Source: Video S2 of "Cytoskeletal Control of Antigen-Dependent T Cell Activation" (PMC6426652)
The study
The authors place Jurkat T cells carrying a defined T cell receptor (1G4) on soft polyacrylamide gels coated with molecules that bind the receptor complex. Fluorescent beads at the gel surface act as position markers: a bead that shifts shows that the gel is being deformed there (traction force microscopy).

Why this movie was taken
It is a comparison case. Other gels in the study carry only a receptor-binding molecule; this 1 kPa gel carries the anti-CD3 antibody OKT3 together with poly-L-lysine, a generally adhesive coating used in earlier force studies. One 1G4 Jurkat cell is seen from the contact plane. Green is actin (actin-SNAP labelled with SNAP-Cell-505); red is the 40 nm beads, present under and around the cell. Single panel, two-colour confocal time-lapse, about 10 s between frames; the printed clock runs from 20.8 s to 603.2 s. No drug is mentioned. Scale bar 5 µm.

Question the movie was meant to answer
On a gel that also carries poly-L-lysine, how do the cell's actin and the beads behave over about 10 min, and where and when, if at all, do beads move?

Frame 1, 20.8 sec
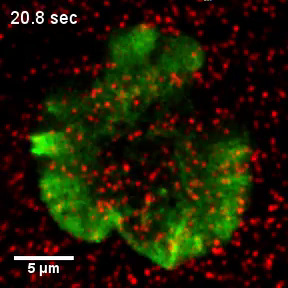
This Jurkat T cell is already spread on the gel, pushing out its margin with actin while its receptors engage the surface. OKT3 binds the CD3 chains of the receptor complex. In T cells generally, this triggers signalling that drives Arp2/3-branched actin assembly at the rim; the network flows inward, helped by myosin II arcs, and is taken apart near the centre. If flowing actin is coupled through bound receptors to the gel, it should drag the soft 1 kPa surface and its beads inward. Poly-L-lysine adds charge-based attachment to the membrane at large, so traction here need not pass through the receptor alone.

The contact is about 18-20 µm across, and actin is concentrated in separate peripheral lobes around an actin-poor centre, the usual layout of an activated T cell contact. The rim is uneven: broad lamellipodial sheets cover much of the margin, one short, very actin-rich protrusion stands out on one flank, and a deep notch separates two lobes. Two rounded, smoother lobes at the opposite end could be thin sheets or blebs. Beads lie beneath both lobes and centre, so both can report force, but a single frame has no reference position, so displacement cannot yet be judged.

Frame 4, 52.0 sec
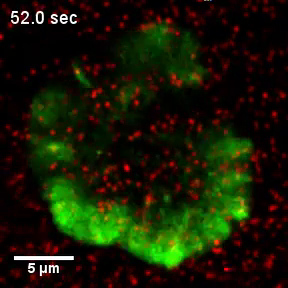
The cell is remodelling its rim and filling gaps between lobes, with little sign that this pulls on the gel. The deep notch closes as the neighbouring lobes join, probably through new branched actin assembly, leaving a nearly continuous actin band along that side. The very actin-rich protrusion fades as its patch shifts about 0.8-1 µm inward over 31 s, consistent with retraction or retrograde flow. By 52 s, a faint lobe has spread beside it and a thin, filopodium-like spike or retraction fibre has appeared. The opposite lobes merge into one ragged sheet, which favours lamellipodia over blebs.

The sudden brightening of the whole lower band at 52 s should not be read as an assembly burst: it is uniform, arrives within one 10 s frame, and comes as beads dim everywhere, even outside the cell, so the imaging plane has probably shifted.

Beads beneath the centre, the closing notch and the moving patch stay in nearly the same pattern, so actin is either slipping over the gel or loading it too weakly to see yet.

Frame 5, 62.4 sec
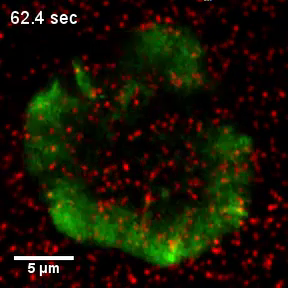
The cell is shifting its protrusive activity around the rim. The flank where the actin-rich protrusion had faded now spreads: two faint patches join into one continuous sheet, its edge advances about 0.5 µm in 10 s, and actin builds up at a newly pointed corner. This fits fresh lamellipodial assembly. The nearby spike persists and thickens, so it is probably a maintained actin bundle or fold rather than a thin trailing fibre.

Along the opposite actin-rich band, the remaining small notch fills, giving a smoother edge, but actin loses its bright clusters while the beads there become clearer. That reversal suggests the earlier brightening was partly focus-related; since the spreading flank brightens at the same time, focus or bleaching alone cannot explain the redistribution.

Beneath the band's inner edge and the actin-poor centre, the bead clusters keep their arrangement, with no clear inward pull. Actin can evidently reorganise here without visibly deforming the gel, perhaps because it is weakly coupled to it.

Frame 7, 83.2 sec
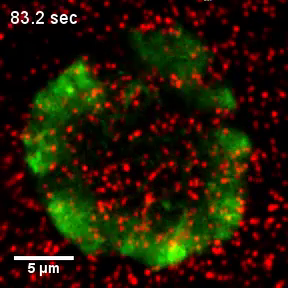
The cell is still extending its contact, filling gaps between lobes while parts of its consolidated rim come apart. On the flank with the spike, the sheet spreads across the gap and takes the spike in, forming one actin-rich lobe by 83 s. The spike was therefore probably the folded edge or ruffle of a neighbouring sheet rather than a stable bundle. A new lobe also appears between the faint far sheet and the next flank: a dim veil reaches about 2 µm out within 10 s, then its tip gains actin. At about 0.2 µm/s this is quicker than the mean actin flow measured in other Jurkat contacts (about 0.09 µm/s) but within its range (up to 0.36 µm/s) [PMC2912367], so branched assembly could produce it; membrane settling onto the gel or blebbing ahead of actin is the alternative.

Elsewhere, the actin-rich band thins and a notch reopens, while a persistent actin focus intensifies and sends a streak inward, possibly a bundle under tension. Even so, the beads beneath the focus, new lobes and centre show no clear inward shift, again suggesting weak coupling or low load so far.

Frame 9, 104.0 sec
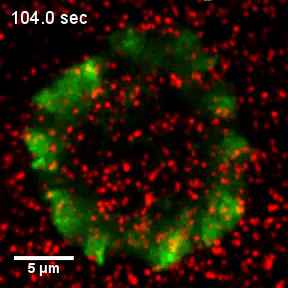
The cell is breaking its rim into separate adhesive lobes, with local retraction now matching protrusion. Two stretches of rim lose actin: the broad band on one flank splits in two, and the sheet between the lower-flank lobe and the persistent actin focus thins and draws back, opening a bay. Beside that bay, the lobe's corner first pushes out, then narrows to an actin-rich point about 1 µm beyond its old edge. It probably combines new protrusion with an attached tip left standing as neighbouring membrane withdraws.

Meanwhile the faint far sheet reaches about 1.5-2 µm sideways toward the actin-rich band and gathers actin at its new end, while its link to the adjacent small lobe fades. Simultaneous gain and loss argues for locally regulated assembly and disassembly.

The streak from the focus becomes diffuse, so it was at most a short-lived bundle. Beads beneath the retracting lobes, pointed tip and centre hold their arrangement: even withdrawal here leaves no visible drag on the gel.

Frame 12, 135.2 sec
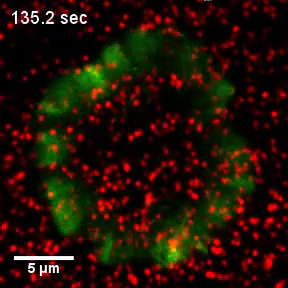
The cell is closing the far gap in its contact ring while withdrawing the flank beside it, and the gel beneath begins to be drawn inward. The faint far sheet first sends a dim veil to the actin-rich band, then actin accumulates there in a rounded lobe about 2 µm wide. That order resembles the earlier lobe, and suggests membrane spreading or blebbing followed by cortical actin assembly.

Next to it, the two halves of the split band thin, and the outer edge of the smaller one draws in by about 0.8 µm over 31 s. Slowed polymerisation with continued inward flow, perhaps aided by myosin, could produce this. The bay beside the narrowing tip refills with a faint sheet, and a small new protrusion forms on the opposite flank as the lobe beneath it dims.

Beads keep their arrangement to the eye, but those under the actin ring have moved inward by about 15 nm on average since 104 s, most on the retracting side, while distant beads hardly move. The shift is small but collective, so flowing actin is probably starting to load the gel instead of only slipping over it.

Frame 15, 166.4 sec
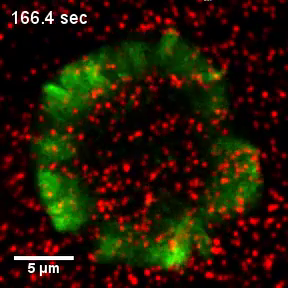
The cell is rebuilding actin along much of its rim, extending some lobes while pulling others in. On the flank beside the filled far gap, the sheet first spreads at its corner, then actin gathers at the tip and, by 166 s, forms a dense wedge about 2 µm long pointing inward, with a cleft beside it. Assembly before condensation suggests a ruffle, fold or bundle formed within new branched network. The rounded gap-filling lobe flattens into its neighbours. The lobe farther along this flank also gains actin and advances about 0.6-0.8 µm, reversing some of the earlier thinning.

Across the contact, the small protrusion retracts while the lobe beneath it rounds outward and recovers actin. Its link toward the persistent focus thins, and the focus again sends a diffuse streak inward.

No bead visibly jumps under the wedge or focus. The slow pull continues, however: beads under the ring now lie about 30 nm inward of their positions at 73-114 s, about 40 nm on the flank with the wedge and almost none on the opposite flank. The load therefore looks gradual and shared, with no local tug tied to the wedge.

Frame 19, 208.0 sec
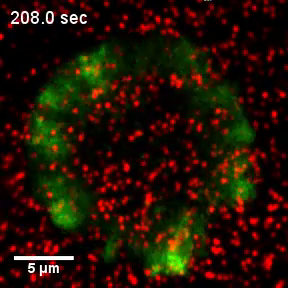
The cell is turning over its dense actin within tens of seconds while filling the last large bay in its contact ring. The wedge breaks up first, fading to diffuse actin by 198 s, and a smooth sheet then spreads across its cleft, so the wedge was a transient ruffle or fold rather than a stable bundle. The neighbouring lobe puts out a small corner that condenses into a bright focus by 187 s, then disperses inward, consistent with a brief assembly burst followed by retrograde flow and disassembly.

On the opposite flank, a dim veil bulges about 2 µm into the bay before actin gathers at its edge, repeating the veil-first order, while the lobe below thins and draws in slightly. Beside the persistent focus, the sheet withdraws, leaving a narrow actin remnant, yet the focus itself advances about 0.5 µm. Since it stays bright, bleaching or focus cannot explain all the dimming elsewhere.

Beads beneath these sites make no visible jump, but the ring beads are now about 40 nm inward of their early positions, with the flank that held the wedge ahead at about 65 nm. The pull outlasts each burst, so it is not carried by any one lobe.

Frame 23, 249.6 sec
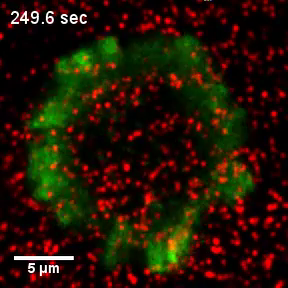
The cell is re-extending one flank in pulses while the gel under its ring is drawn further inward. On the flank below the faint far sheet, the actin patch first dims and condenses (by about 229 s). Smooth veils then push out past it by 239 s, and actin gathers in them within the next 10 s as two dense lobes, again in the veil-first order. Farther along, a thin edge streak becomes a focus, then a pointed wedge, and finally the sharp border of a sheet beside a cleft. It is probably a short-lived fold or bundle at the sheet's edge. Below the cleft, actin fills a weak stretch of rim as the neighbouring lobe thins, so assembly seems to shift sideways.

The persistent focus dims by about a quarter, as it did near 135 s, while its lobe narrows into an inward streak, and the remnant beside it widens again. Across the contact, the corner draws in by about 0.7 µm.

Two-thirds of the ring beads shift inward in this interval, by about 20 nm on average, bringing the total to about 50 nm and to about 80 nm on the pulsing flank; beads well outside the cell stay put. Network flow behind the advancing edge could supply this pull.

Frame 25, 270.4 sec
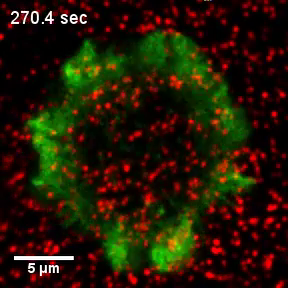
The cell is pulling in stretches of rim between standing points and rebuilding actin beside them. The two newly formed dense lobes are short-lived. By 260 s actin condenses inward in one as a faint spike rises between them; by 270 s the other has faded and drawn back about 1 µm, and the spike has filled into an actin-rich point. The rim below the cleft withdraws by nearly 1 µm, leaving a small tip, and the corner across the contact narrows to a spike as its sides retract. Fine radial actin spikes fringe the withdrawn rims on both sides of the lower lobes, like retraction fibres or exposed bundles. The points are probably adhesive anchors or ruffled corners, perhaps held by poly-L-lysine.

Meanwhile the faint far sheet gains actin and advances about 0.7 µm, and actin bridges the cleft. The persistent focus spreads into a broader patch, while the remnant beside it thickens.

No single point tugs visibly on its beads, but the ring beads as a group now sit about 65 nm inward, most on the flank with the retracting lobes (80-95 nm). Traction is therefore transmitted, spread along the ring more than focused at the points.

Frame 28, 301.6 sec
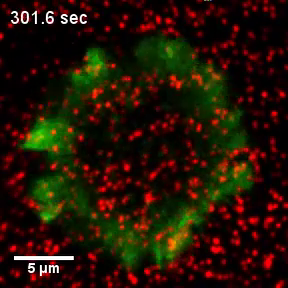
The cell is breaking its recently bridged flank into two separate protrusions, redistributing actin along the rim instead of holding a stable ring. From 281 s, actin condenses in the upper part of this flank. By 302 s it has formed a dense wedge whose tip is about 0.7 µm farther out, while the rim below thins and withdraws into a bay. Below the bay, the small tip first draws inward as a focus. A faint veil then spreads outside it by 291 s and gains actin within 10 s, again in the veil-first order.

The points left last time behave differently. Across the contact, the spike's tip stays almost in place while actin fills in beside it, which fits an anchor. The small tip and the actin-rich point next to the far sheet both pull back, so not all are lasting anchors. The far sheet dims and retreats about 0.5 µm, and the persistent focus's patch narrows into a streak along the edge.

Beads under the wedge and bay do not jump, yet the slow inward displacement persists, averaging about 70 nm under the ring and over 100 nm on the bay flank. It continues through both assembly and withdrawal, so the reorganisation does not release the gel.

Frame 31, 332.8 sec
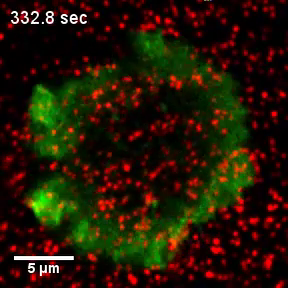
The cell is moving its protrusive activity sideways along the rim: it dismantles the dense wedge and extends new lobes beside it. By 312 s the wedge has thinned, leaving a narrow actin-rich spike along its lower edge, probably a short-lived bundle or folded margin. The spike disperses within 10 s, and the tip withdraws about 1 µm. Meanwhile a faint sheet spreads from the wedge toward the neighbouring lobe and becomes actin-rich by 333 s, again veil-first. That neighbour, beside the far sheet, disperses and retracts about 1.5 µm, so local retraction accompanies the expansion.

Across the bay, actin in the lower lobe spreads from a focus at its tip into a dense patch, suggesting a fresh burst of assembly. Next to it, a small focus widens into a new lobe, while clefts on the far side of the contact fill and the persistent focus thins.

Beads under the dense patch show no tug of their own, while ring beads overall are now about 85 nm inward, and 100-125 nm on the busy flank against about 45 nm on the opposite one. The gel is most displaced under the side where actin turns over most strongly, which fits flow-driven traction.

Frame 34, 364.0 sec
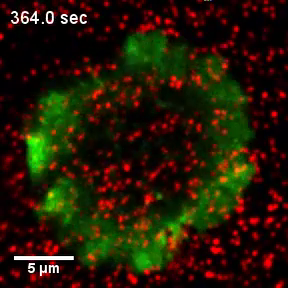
The cell is starting a new burst of actin assembly at the mouth of the bay while it takes down the two dense patches on either side. By 343 s a faint veil lies outside the sheet just above the bay. By 354 s it has become an actin-rich fin pointing across the mouth, and by 364 s a dense block over 3 µm long, again veil-first. Actin in the lower lobe compacts into a rounded focus, then dims as the outer edge draws back about 1 µm. The upper lobe condenses, spreads inward and fades. Peaks in neighbouring lobes are thus staggered, pointing to local assembly bursts ended by flow and disassembly.

The far sheet widens by about 1 µm beside a newly distinct lobe, and actin-rich streaks return near the persistent focus.

The inward displacement of the gel pauses: ring beads stay about 85 nm inward with no net change, even as the block assembles. A dense burst at the very edge therefore need not add traction at once, and the strain already built up is held.

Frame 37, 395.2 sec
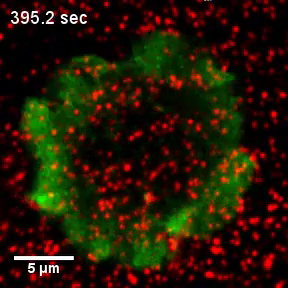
The cell is joining separate actin bursts into a nearly continuous band along the flank that held the bay, and the gel under its ring is pulled in again. By 374 s the dense block has shifted inward and spread along the edge toward the lower lobe, and by 385 s its actin bridges the bay. The block then thins and its outer edge draws back by 0.5-1 µm, consistent with inward flow and disassembly. Above it, a faint sheet reaches outward by 385 s and is actin-rich by 395 s, while a fresh focus forms at the lower lobe's tip.

A thin sheet also fills the gap toward the far sheet, gaining an actin-lined edge by 395 s; the far sheet dims and its near corner retracts. Across the contact, one margin withdraws, and the streaks near the persistent focus condense into a compact patch.

Almost two-thirds of ring beads move inward, by about 20 nm on average and about 35 nm on the bay flank, reaching roughly 105 nm in total. This follows the block's inward shift, so flow of its network may drag the gel, but the pull is broad and extends beneath other lobes too.

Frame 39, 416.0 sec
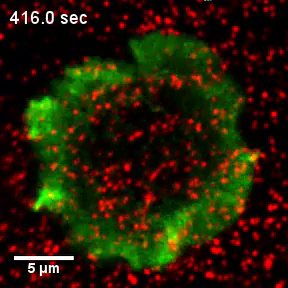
The cell is breaking its newly joined flank apart again: actin drains from the bridge while the lobes on either side concentrate it, and the gel recoils slightly. The bridge thins by 406 s and is only a faint sheet by 416 s. The former block's lobe condenses into dense corners as its outer edge draws in slightly. The lower lobe narrows to an actin-rich wedge with a pointed tip as its brightest actin shifts inward, probably by flow and contraction around a tip that is still attached. The continuous band was therefore a brief overlap of assembly bursts, not a stable ring.

Elsewhere, the far sheet spreads sideways until the adjoining pointed corner becomes part of a smooth margin, while the thin sheet on its other side fills with actin. Across the contact, the rim draws in between two corners. The compact patch near the persistent focus elongates outward, joining the lobe beyond it.

Two-thirds of ring beads shift outward, by about 20 nm on average and more near the persistent focus, while distant beads hardly move. Part of the load is thus released, perhaps as network links to the gel let go, but about 100 nm of inward strain remains.

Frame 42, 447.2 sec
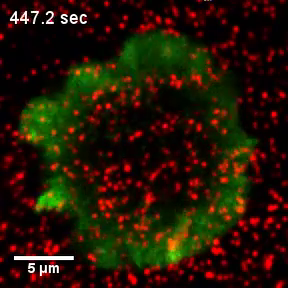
The cell is switching the former block's lobe from condensation back to spreading. By 437 s its dense corners fade and its outer edge draws in about 0.5 µm. Within the next 10 s it expands about 0.9 µm into a smooth, rounded, actin-dim lobe, resembling the veil stage of earlier lobes, so membrane spreading or blebbing probably outpaced actin assembly.

Along the lower lobe, actin narrows by 426 s to a streak along its edge, then broadens into a rounded patch. The tip barely moves, supporting the attachment suggested earlier, while the rim on both sides retreats roughly 0.5-1 µm.

The far sheet spreads into the cleft beside it. Across the contact, a small protrusion grows above the pointed corner as the margin below draws in, and near the persistent focus the patch shrinks toward the edge while the adjoining bay fills.

Ring beads show no net shift in this interval and stay about 95 nm inward of their early positions, below the earlier peak. Traction is therefore neither rebuilt nor fully lost as actin dims around much of the rim, and rapid spreading of the actin-dim lobe adds no pull, as expected if its network is sparse.

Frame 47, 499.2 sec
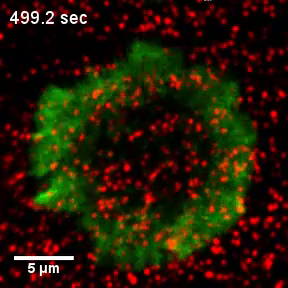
The cell is rebuilding the bridge along the bay flank, this time by spreading sideways while its outer edge retreats. Between 457 and 478 s the former block's lobe sends a faint veil about 2.5 µm along the mouth of the bay toward the lower lobe. Actin fills it over the next 10-20 s, again veil-first, leaving only a narrow cleft. Meanwhile the lobe's outer margin draws in by about 1 µm, so protrusion has turned along the rim. The lower lobe disperses its dense patch and its tip slips inward before re-extending, then gathers actin into a streak beside the cleft. This weakens the earlier reading of a firmly attached tip.

Across the contact, a thin sheet fills the concave rim above the pointed corner and becomes actin-rich. The far sheet narrows and its flanks retreat by 1-1.5 µm, while the persistent focus spreads out and fades.

The gel keeps relaxing at first, to about 80 nm of mean inward displacement under the ring near 457 s, then is pulled back to about 100 nm by 499 s as actin returns to the rim. The coincidence suggests, without proving, that renewed network flow restores the load.

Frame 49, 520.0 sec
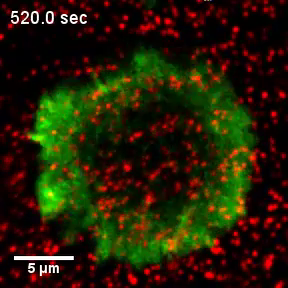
The cell briefly completes the bridge along the bay flank and brightens with actin around most of its rim, and the gel beneath is drawn inward faster than before. By 510 s a dim sheet has filled the remaining cleft, and the lower lobe's streak has broadened into a dense block, probably through new branched assembly. Within the next 10 s the bridge's outer edge withdraws by about 0.7 µm, exposing an actin-rich spike at its boundary with the upper lobe. The spike's tip also reaches slightly farther out, so retraction alone does not explain it; an extending bundle or folded margin is plausible. The lower lobe stays dense but rounds up as its old tip draws in, and a faint veil appears in the bay below it, not yet rich in actin. Across the contact, a protruding corner is smoothed away, and the far sheet narrows and retreats about 0.5 µm.

In these 20 s, 71% of ring beads move inward, by about 30 nm on average and about 50 nm on the bay and far flanks, while beads well outside move only a few nanometres. This is the strongest collective pull so far, and it coincides with the rim-wide rise in actin, so assembly-driven flow is a plausible source.

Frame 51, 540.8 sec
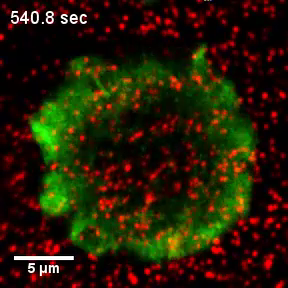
The cell is opening two new contact lobes while its older protrusions condense or retreat. In the bay below the lower lobe, the faint veil gathers actin into a rounded knob by 530 s. By 541 s it has merged with the next lobe, leaving an actin-rich border around an actin-poor pocket, perhaps sparsely filled membrane or a spot not yet in contact. Between the former block's lobe and the far sheet, a new sheet spreads about 2 µm within 10 s and takes in a thin actin spike. The spike stays visible inside it, so it is probably a true bundle that the sheet grew around.

On the former block's lobe, the spike broadens into a dense wedge as the bridge beside it thins and retracts. Beyond the far sheet, which draws back about 0.7 µm, a narrow protrusion extends about 1.5 µm by 530 s and persists while the neighbouring rim withdraws.

The renewed pull is sustained: ring beads are now about 150 nm inward on average, and 175-185 nm beneath the new sheet and far sheet. No bead stands out beneath the pocket or wedge, so the strain belongs to the ring as a whole.

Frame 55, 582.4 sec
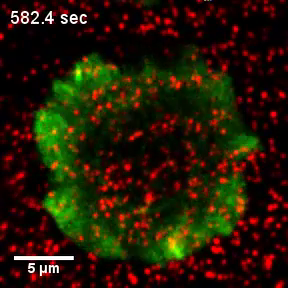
The cell is joining the lobes around the bay into a smoother margin while its opposite side retracts. The wedge on the former block's lobe first narrows to an arc along the lobe's edge, then by 582 s spreads through a rounded lobe extending toward the lower one, as expected if dense actin disperses into a sheet. The lower lobe first dims and draws in. A sheet then fills its notch with the next lobe, and the pocket fills with actin, so it was only transiently sparse.

The spike in the newest sheet fades within 10 s, so any bundle there was short-lived. Actin instead gathers at that sheet's outer edge, and a veil beside it becomes actin-rich by 582 s. A faint curved actin strand appears along the inner border of the lower ring, possibly an actomyosin arc, though myosin is not labelled.

Across the contact, the rim withdraws about 0.7 µm on both sides of a corner whose tip stays out and gains actin, suggesting a local anchor. The gel stays strained, with ring beads near 150 nm inward. Beads under the lower flanks, beneath the filled pocket and the strand, are drawn in farthest, by about 200 nm.

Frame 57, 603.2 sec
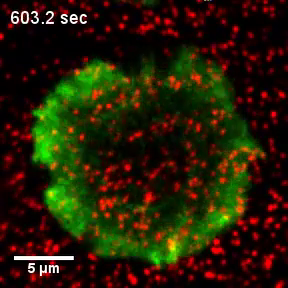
The cell ends the recording still remodelling its rim, now linking separate lobes into an actin-rich band above a gel that it holds under inward strain. In the former block's lobe, actin shifts from a broad patch to the outer edge, while the lobe's lower corner pushes out about 0.7 µm. Actin also fills the clefts toward the next sheets, probably through new edge assembly, but the notch above the lower lobe sharpens. At the bottom of the contact, a weak stretch of rim fills as a small spike becomes a second focus beside the dense one. The far margin extends a faint protrusion that widens into an actin-containing lobe, again veil-first.

The corner I called a local anchor disperses its actin and its tip slides almost 1 µm, so it was at most temporarily attached.

Ring beads end about 150 nm inward of their early positions, some by 250-370 nm. The shift peaks 1-5 µm inside the cell edge, falls to nearly zero at the contact centre and fades within about 4 µm outside it, as expected for centripetal traction by the actin ring. It was too slow to notice between neighbouring frames. Strain set before 20.8 s, and tugs that recoil within 10 s, cannot be judged.

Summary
OKT3 engages CD3 on the Jurkat cell, and signalling downstream of it is known to drive branched actin assembly at the contact rim. Poly-L-lysine adds adhesion that bypasses the receptor. At 20.8 s the cell is already spread, with uneven lobes and hazy actin inside the contact. By about 135 s this inner actin has largely cleared, leaving a patchy ring around an actin-poor centre; by 520-603 s the ring has thickened inward again. Throughout, lobes extend, condense into dense wedges or blocks and disperse within tens of seconds, while neighbouring stretches retract by about 1 µm. The wedge at 302 s, the block at 364 s and the bridges at 385 and 510 s are all transient. From 582 s the lobes join into a smoother, actin-rich band, although notches remain. Actin texture moves mainly inward, at very roughly 0.02-0.04 µm/s at this frame rate. Beneath it, the gel is drawn inward slowly and collectively from about 110 s to 540 s, then held.

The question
The beads do move. Relative to 73-114 s, beads under the ring shift inward by about 30 nm by 166 s, 85 nm by 333 s, 105 nm by 395 s and 150 nm by 541-603 s, some by 250-370 nm. The shift peaks 1-5 µm inside the cell edge, is near zero at the contact centre and fades by about 4 µm outside. It is largest on the flanks where actin turns over most strongly (about 140-210 nm) and smallest on the opposite side (about 70 nm). It is not perfectly steady: about 20-25 nm is released between 395 and 457 s, and 40-50 nm is added between 489 and 541 s, as actin rises around the rim. Individual wedges and lobes cause no clear local tug. In the study's cell on a gel with receptor ligand alone, single peripheral beads instead jump several tenths of a micrometre and recoil within seconds. The shared, sustained strain here fits adhesion spread through poly-L-lysine, but this is one cell, 10 s sampling would miss brief recoils, and there is no force-free reference, so the total strain and the role of poly-L-lysine remain unproven.

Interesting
1. New lobes often appear as dim veils before actin fills them (83, 135, 239, 354 and 468-499 s), and around the whole rim, edge advance precedes the rise in edge actin by about 10 s. Membrane settling or blebbing may precede cortical assembly. Fairly sure of the order, unsure of the cause, since thin or out-of-focus actin looks similar. Test: image a membrane dye with actin by TIRF, and inhibit Arp2/3 or myosin II.

2. Dense actin peaks at different times in neighbouring lobes (343-416 s), suggesting local excitable assembly limited by depletion or inhibition, yet the gel strain beneath rises almost smoothly. The ring may average many bursts into one steady pull. Fairly sure of the staggering and the smooth strain, unsure of the link, because total actin and inward bead speed correlate only weakly. Test: fast imaging with bead tracking, and Arp2/3 or WAVE reporters, with and without poly-L-lysine.

3. The gel is displaced most near the inner part of the actin ring, not under the bright outer edge. Actomyosin arcs there could pull, or drag from flow could add up across the ring. Confident of the position, unsure of the mechanism. Test: label myosin, block it or assembly separately, and remove the cell to obtain the relaxed bead positions.

